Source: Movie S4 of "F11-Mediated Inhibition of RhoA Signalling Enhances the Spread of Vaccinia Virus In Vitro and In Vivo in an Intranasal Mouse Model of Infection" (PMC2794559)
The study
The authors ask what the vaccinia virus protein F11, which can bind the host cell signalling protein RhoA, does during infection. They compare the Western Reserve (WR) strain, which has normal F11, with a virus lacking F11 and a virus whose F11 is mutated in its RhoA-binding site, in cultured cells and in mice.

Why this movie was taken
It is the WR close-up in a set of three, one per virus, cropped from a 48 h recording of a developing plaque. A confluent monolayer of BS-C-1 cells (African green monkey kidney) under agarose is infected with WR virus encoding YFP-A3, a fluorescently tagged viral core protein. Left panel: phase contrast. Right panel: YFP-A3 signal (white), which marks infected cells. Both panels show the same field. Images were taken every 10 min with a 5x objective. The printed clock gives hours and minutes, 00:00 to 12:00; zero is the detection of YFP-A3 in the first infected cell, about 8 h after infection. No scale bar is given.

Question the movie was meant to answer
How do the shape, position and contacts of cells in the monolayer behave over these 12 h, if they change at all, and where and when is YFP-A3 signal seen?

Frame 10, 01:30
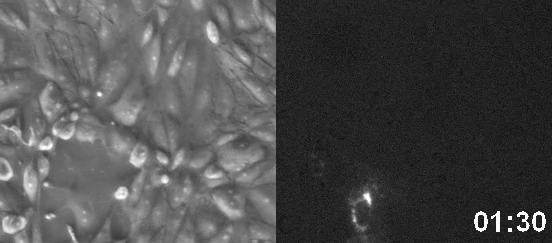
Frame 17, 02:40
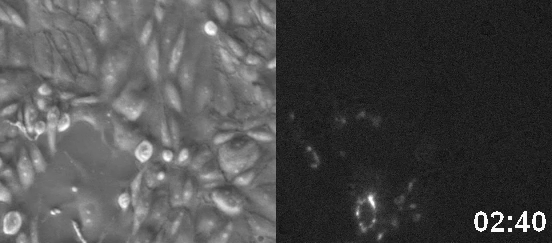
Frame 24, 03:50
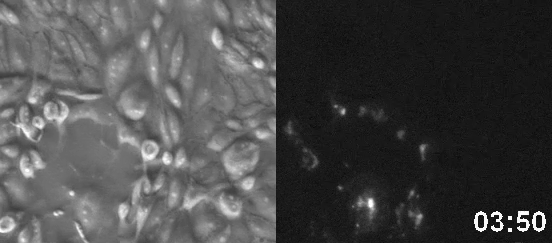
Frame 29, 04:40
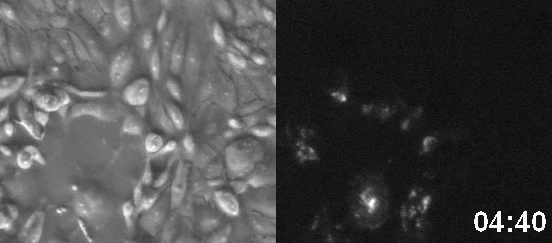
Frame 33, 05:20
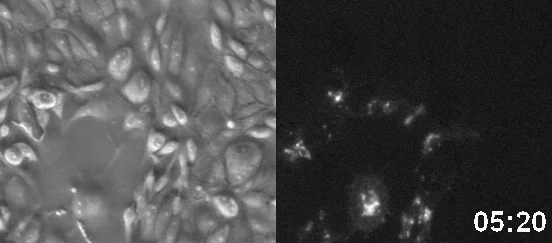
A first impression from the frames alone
Distant cells thicken into spindles together, hours before any YFP-A3 appears in that region. Seen: between about 00:20 and 01:20 several nearly invisible flat cells in the upper sheet become separate, bright spindles at about the same time. That region shows no clear YFP-A3 for most of the movie, with faint signal only late. Notes suggested early infection as a cause, but such a long dark interval is hard to fit to one virus cycle if these cells were infected by about 01:00. Inference: some compaction could be a response of uninfected cells to lost sheet tension, or to a secreted factor such as the EGF-like vaccinia growth factor, which is known from other work to stimulate neighbouring cells. If so, sheet loosening reaches ahead of infection. A focus change could exaggerate the onset.

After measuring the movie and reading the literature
Early cell brightening is mostly field-wide; contraction follows
In the one normal-virus recording available, cells above a young plaque become more distinct in the first 80 minutes, but cells across the whole field do so too, more weakly, and a sharper contraction reaches these cells about five hours later, one to two hours before viral signal appears in that area.

The reader saw cells above a young WR plaque become distinct spindles between 00:20 and 01:20, in an area with no YFP-A3 until late. The pixels support that in outline. Phase contrast in the spindle box rises 22% by 01:20, and YFP in the area is at noise until about 08:30-09:00. Of four spindles followed, only one began truly faint and brightened strongly, and a fall in spread area was shown in none.

The tests that would settle the cause cannot be run here: there is no mock field, early reporter, inhibitor, second WR plaque or dependable focus standard. What can be tested is whether the change centres on the plaque. In the parent movie S1, the single WR recording, contrast also rises far away: beyond 230 S1 pixels, 6% at 01:20, 12% by 02:40 and over 20% by 5-8 h. The rise is strongest within 45 pixels, modest at 45-80, and shows no orderly decline beyond. The ΔF11L and F11-VK fields show none at any distance, but these are separate recordings and cannot separate virus from optics or culture.

Some measurements go the other way. The spindle box rises 24% where the far median is 6%, the 94th then 83rd percentile of 327 overlapping far boxes. The box beside it in S4 rises 61% by 01:30. Thus a local part sits on the field-wide one, and early infection or lost tension in a few cells remains possible. Two fluorescent specks sharpen over seven hours, suggesting focus drift, but they move and others do not.

A second, larger step was missed. Between 06:00 and 07:30 the spindle box jumps from 21.4 to 30.7 as spindles gather and round up, and YFP appears in the area at 08:30-09:00. Excess contrast precedes YFP at 5 of 5 usable radii, by 0.7-2.0 h; one outer ring shows the reverse order.

The paper reports contraction 2-3 h before YFP-A3, dependent on F11. Its Fig. 4A places arrowheads at or beside these spindles already at 4 h, so the authors dated their contraction earlier than my second step. Later work finds F11-driven contraction from 2 h after infection, so cells can contract while still dark for a late protein.

Seen: an early change that is partly field-wide, then a contraction shortly before YFP. Untested: the cause of the early change. The apparent eight-hour lead most likely joins the two. A bystander response is neither shown nor excluded.

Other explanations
(a) Early infection of some spindles by about 01:00: about 0.15. For: local excess, Fig. 4A arrowheads, later YFP, and an 8 h dark interval resembles the ~8 h between infection and first YFP in the first cell. Against: weaker brightening far away in sheet that stays dark much longer; a second, larger contraction 1-2 h before YFP. (b) Lost sheet tension at the gap: about 0.10. For: 1.13 at 45-80 px, 1.24 in the spindle box, +61% in the upper-right box. Against: no orderly decline (1.07 at 80-120 px, 1.11 at 120-170 px), wide scatter between boxes. (c) Secreted growth factor on uninfected cells: about 0.05. For: paracrine action is proposed. Against: no outward delay seen from this plaque, and S2 and S3 do not brighten though those viruses are expected to keep the factor (inference). Several plaques acting across the well cannot be excluded. (d) Display rescaling alone: about 0.05; phase mean is steady at 114-116 in frames 1-10 and cells change individually.

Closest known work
Nearest opened: PMC2794559 (source). Same movie and same contraction before YFP, given as a 2-3 h lead; it treats contracting cells as infected. Left as new: only the measurement that this WR field brightens at all distances early, a caveat rather than a biological result. PMC5425256 (abstract; keyword passages opened): F11 is required for ROCK-driven contraction from 2 h post infection, through RhoC and RhoD; explains contraction before a late marker but is not about bystander cells. PMC13705586 (passages opened): growth-factor peptide alters signalling in uninfected fibroblasts; no contraction wave in the passages read. It cites Beerli 2019 (not opened). PMC3709573 (search abstract only): spread by repulsion of virions; not cell shape.

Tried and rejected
Per-cell threshold tracking lost s3 and partly s4, and its outlines follow brightness, so spread area is unmeasured. Phase debris in S4 moves or changes and could not serve as a focus standard. Fluorescent specks: two bright S1 specks tighten but move; others show no trend, so focus stays open. Power spectra differ between two S1 corners; the top band drops after frame 1, perhaps from compression. Radial YFP onsets at 105, 120 and 160 px in S1, 120-160 px in S2, and all radii in S3 were triggered at or near time 0 by shading or specks and discarded. The 140 px S1 ring had the opposite order and is kept as a contrary result.

